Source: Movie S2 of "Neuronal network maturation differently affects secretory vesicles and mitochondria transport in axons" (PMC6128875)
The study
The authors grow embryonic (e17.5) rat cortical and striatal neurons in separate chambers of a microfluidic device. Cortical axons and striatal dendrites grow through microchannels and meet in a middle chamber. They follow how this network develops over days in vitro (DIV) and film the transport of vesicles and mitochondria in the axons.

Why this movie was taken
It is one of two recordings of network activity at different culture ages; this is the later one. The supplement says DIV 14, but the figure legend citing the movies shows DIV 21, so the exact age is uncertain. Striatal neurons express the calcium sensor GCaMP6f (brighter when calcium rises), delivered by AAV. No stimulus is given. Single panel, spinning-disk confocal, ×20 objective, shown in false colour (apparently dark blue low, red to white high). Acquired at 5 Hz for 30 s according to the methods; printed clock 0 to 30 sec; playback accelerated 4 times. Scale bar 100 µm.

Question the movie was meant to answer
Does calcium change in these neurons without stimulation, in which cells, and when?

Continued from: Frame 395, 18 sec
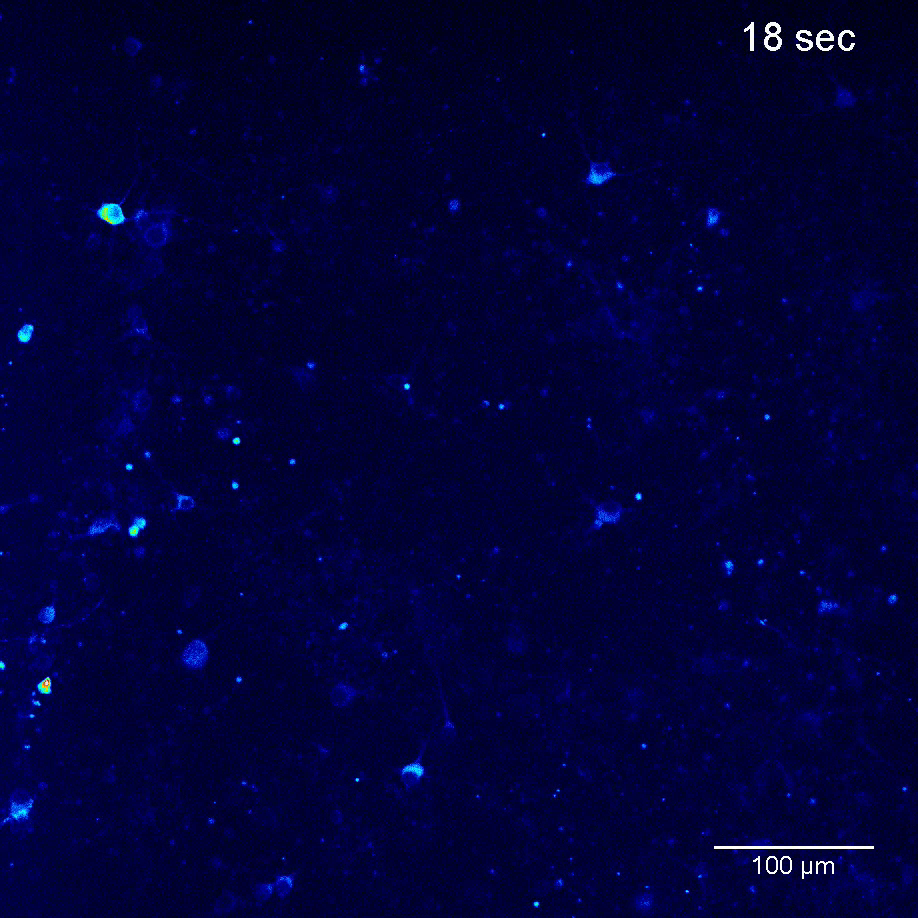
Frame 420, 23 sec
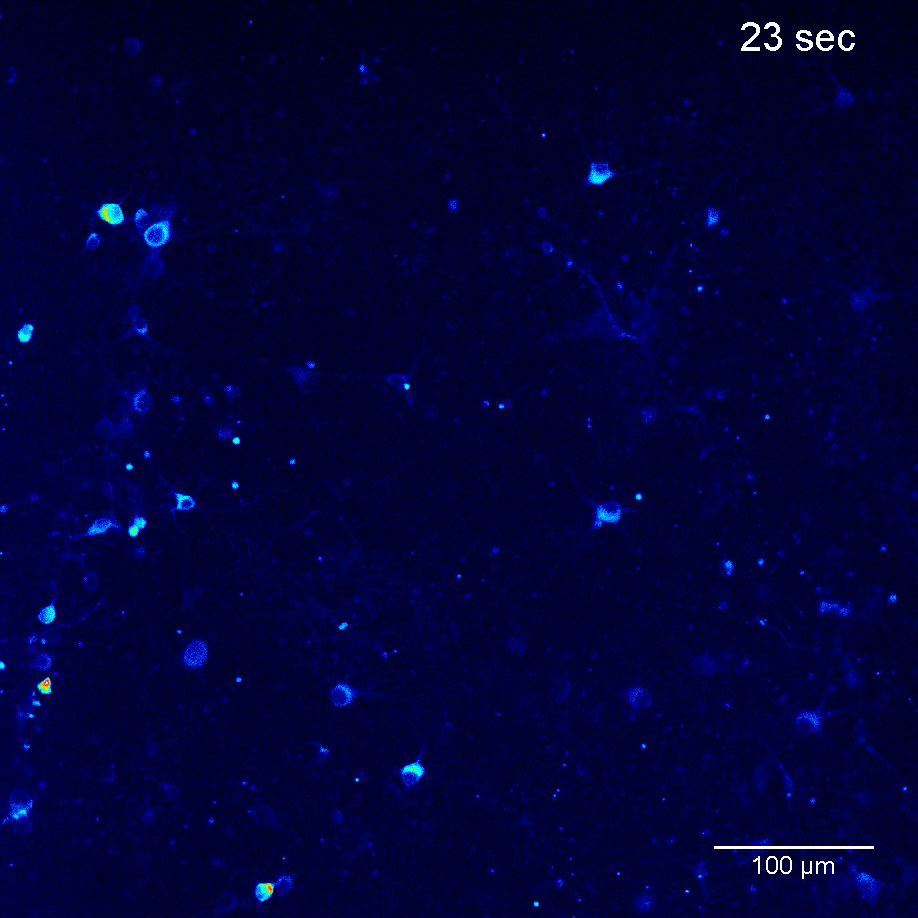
The striatal neurons let the precursor subside by 19 s, then fire the third burst from 19.4 s and begin to clear it. This is the second replay, so the event is not new. The star-shaped soma at left and the large upper-left neighbour, both nearly silent in the precursor, now fill strongly with calcium along with their neurites, slightly after the leading cells. Their earlier silence therefore reflected weak input or a higher firing threshold, not poor health or lack of sensor, and the burst's stronger drive, probably cortical, overcomes it.

The bottom-edge soma also joins, so if potassium currents were restraining it, as I guessed, they did not prevent firing. It loses only about a third of its signal from its peak to 23 s, while the star-shaped soma falls from saturation to about a tenth. The decline is slow but steady from about 21 s, which favours slow extrusion or strong buffering; a sensor near its binding limit could still mask part of the early fall. Most thin neurites fade within about a second, but the upper-right dendrite remains visible at 23 s.

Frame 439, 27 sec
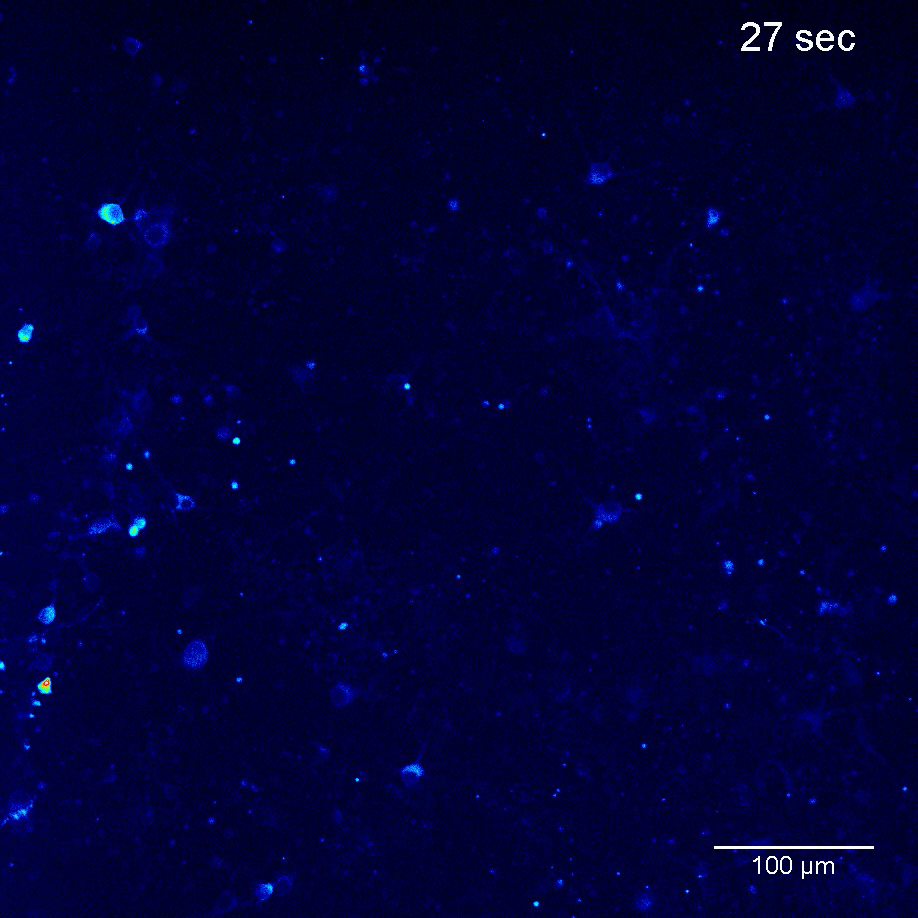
The striatal neurons finish clearing the third burst and return toward rest with no new shared activity. This is the second replay, so the event is not new. Recovery has a similar smooth form in most cells but different rates. The large upper-left neighbour and the upper-right soma are down to a few per cent of their burst signal by 26 s, whereas the bottom-edge soma still holds about half at 24.5 s, a quarter at 26 s and a sixth at 27 s. Because both courses occur together, the difference belongs to the cells. Slow extrusion or strong buffering fits a gradual tail; the movie cannot separate these.

The lower-central soma keeps a raised crescent of cytoplasm beside its dark nucleus at 27 s, close to its level before the burst, so this is mainly a higher resting signal. The soma at the left edge near the bottom retains bright speckles, perhaps sensor aggregates or autofluorescent lysosomes rather than free calcium. The upper-left soma's brief rises near 24.4, 26.4 and 27.2 s, replayed here, probably reflect a few spikes each, as does a lone rise in a small dim body near the star-shaped soma at about 25 s.

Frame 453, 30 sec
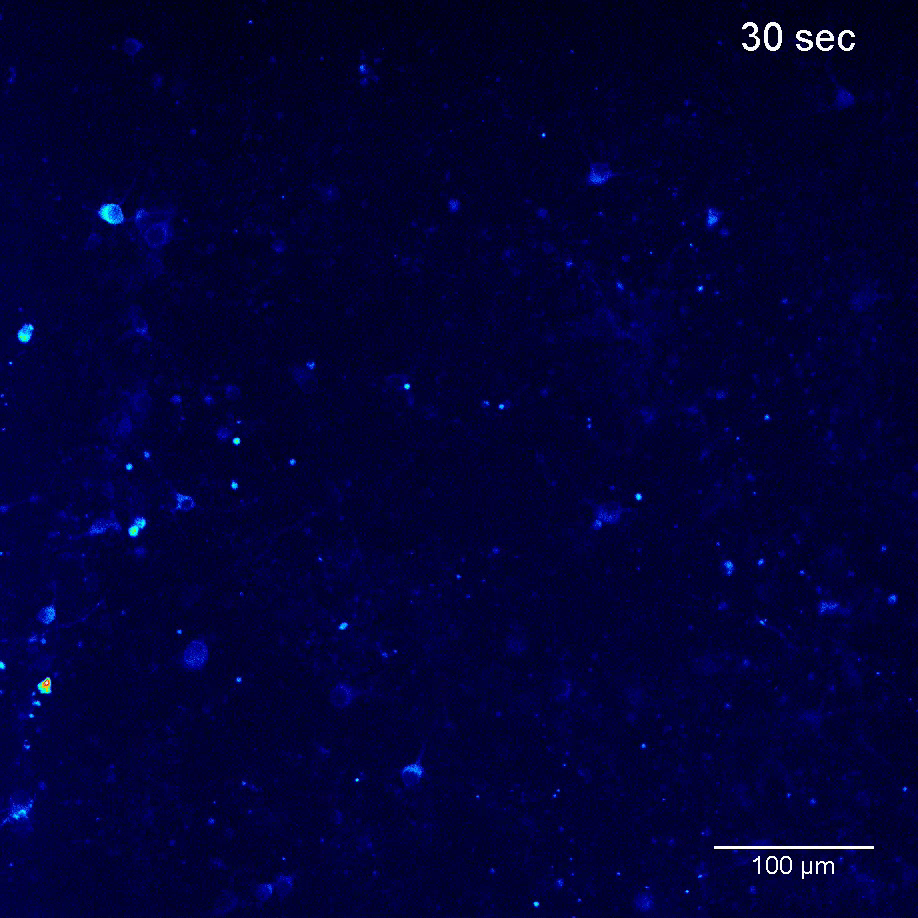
The striatal neurons clear the last calcium from the third burst and fire no further burst to 30 s, in the second replay, so no new event is added. The bottom-edge soma keeps fading to the end and finishes nearly as dim as the cell beside it. This continues its single long tail, as expected from slow extrusion or strong buffering, with a weak leak, perhaps from mitochondria, also possible.

The lower-central soma keeps a faint crescent that barely changes, which points to a higher resting signal in that cell. The upper-right dendrite fades almost into background. The left-edge soma keeps its speckles, which still fits aggregates or lysosomes.

Weak activity persists in a few cells: the upper-right and left-edge somata and some small bodies rise slightly near 28 s, and the upper-left soma near 29.4 s, without recruiting their neighbours. About 10 s after the third onset these could be failed ignitions or isolated spikes. With intervals of about 9 and 11 s, the absence of a burst by 30 s neither confirms nor excludes a regular rhythm.

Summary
Cultured striatal neurons, probably mostly GABAergic, mainly rest until network input drives them to fire together; calcium then enters somata and dendrites, and pumps and exchangers clear it. The movie shows one 30 s recording three times, so its nine events are three bursts. The first began before 0 s, probably by about 0.8 s. The second starts at about 8.4 s and the third at about 19.4 s, an interval of 11 s. Each recruits cells across the field within about 0.4 s, in a similar order. At 18.2-18.6 s a subset is briefly active, and this mostly subsides before the third burst; smaller rises in single or few cells occur between bursts. Thin neurites lose half their signal in about 0.8 s, most somata in about 2 s, and the bottom-edge soma in 3.6 s. No shared burst follows before 30 s. The driver is probably cortical glutamate release, but those axons are unlabelled; in similar compartmented cultures, glutamate blockers abolish spontaneous depolarisations and cutting the cortical connection greatly reduces striatal activity [PMC4403293]. Synaptic depression and slow cellular adaptation could set the pauses, as inferred for cortical cultures [PMC3795681].

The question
Yes: calcium rises without stimulation in most well-differentiated striatal neurons, in somata and neurites, across the field. High calcium at clock 0 belongs to the first burst, whose onset is missed; onsets at about 8.4 and 19.4 s are captured. Small round bodies do not respond, and the large round cell at lower left responds only weakly. The movie answers clearly whether calcium changes, in which cells and when, and shows which cells rise first to within 0.2 s. It does not show what triggers the bursts or whether they are regular. In the companion DIV 7 recording cells flicker largely independently, without shared bursts. That fits activity becoming synchronous with age, but there is one field at each age and this culture's age is uncertain.

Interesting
1. The same scattered cells lead both captured onsets: the upper-left, upper-right, central and lower-central somata, all of which also took part in the 18 s precursor. They may be more excitable or receive stronger or earlier input, like the burst leaders of other cultures [PMC3704672]. The left-edge soma joins the precursor but is among the last in the bursts. I am confident of the order, but only two onsets were seen. Longer, faster imaging with labelled cortical axons, and silencing them, would test this.

2. The bottom-edge soma loses calcium signal smoothly but about twice as slowly as most cells after every burst. Slow extrusion, strong buffering, or a sensor near saturation could explain it. The pattern is reliable; its cause is unknown. Patch recording with a lower-affinity indicator, then identifying the cell type (for example parvalbumin staining), would separate these.

3. Activity continues outside the bursts. The upper-left soma shows repeated small transients, the upper-right and left-edge somata rise together near 28 s, and a small body near the star-shaped soma rises alone at about 25 s. A dim cell near the right edge responds strongly to the second burst, little to the third, and fluctuates slowly between them. I am confident that these changes occur, but not that all reflect spikes or that all these cells are neurons. Trace analysis of raw data, cell-type staining and glutamate blockers could decide.

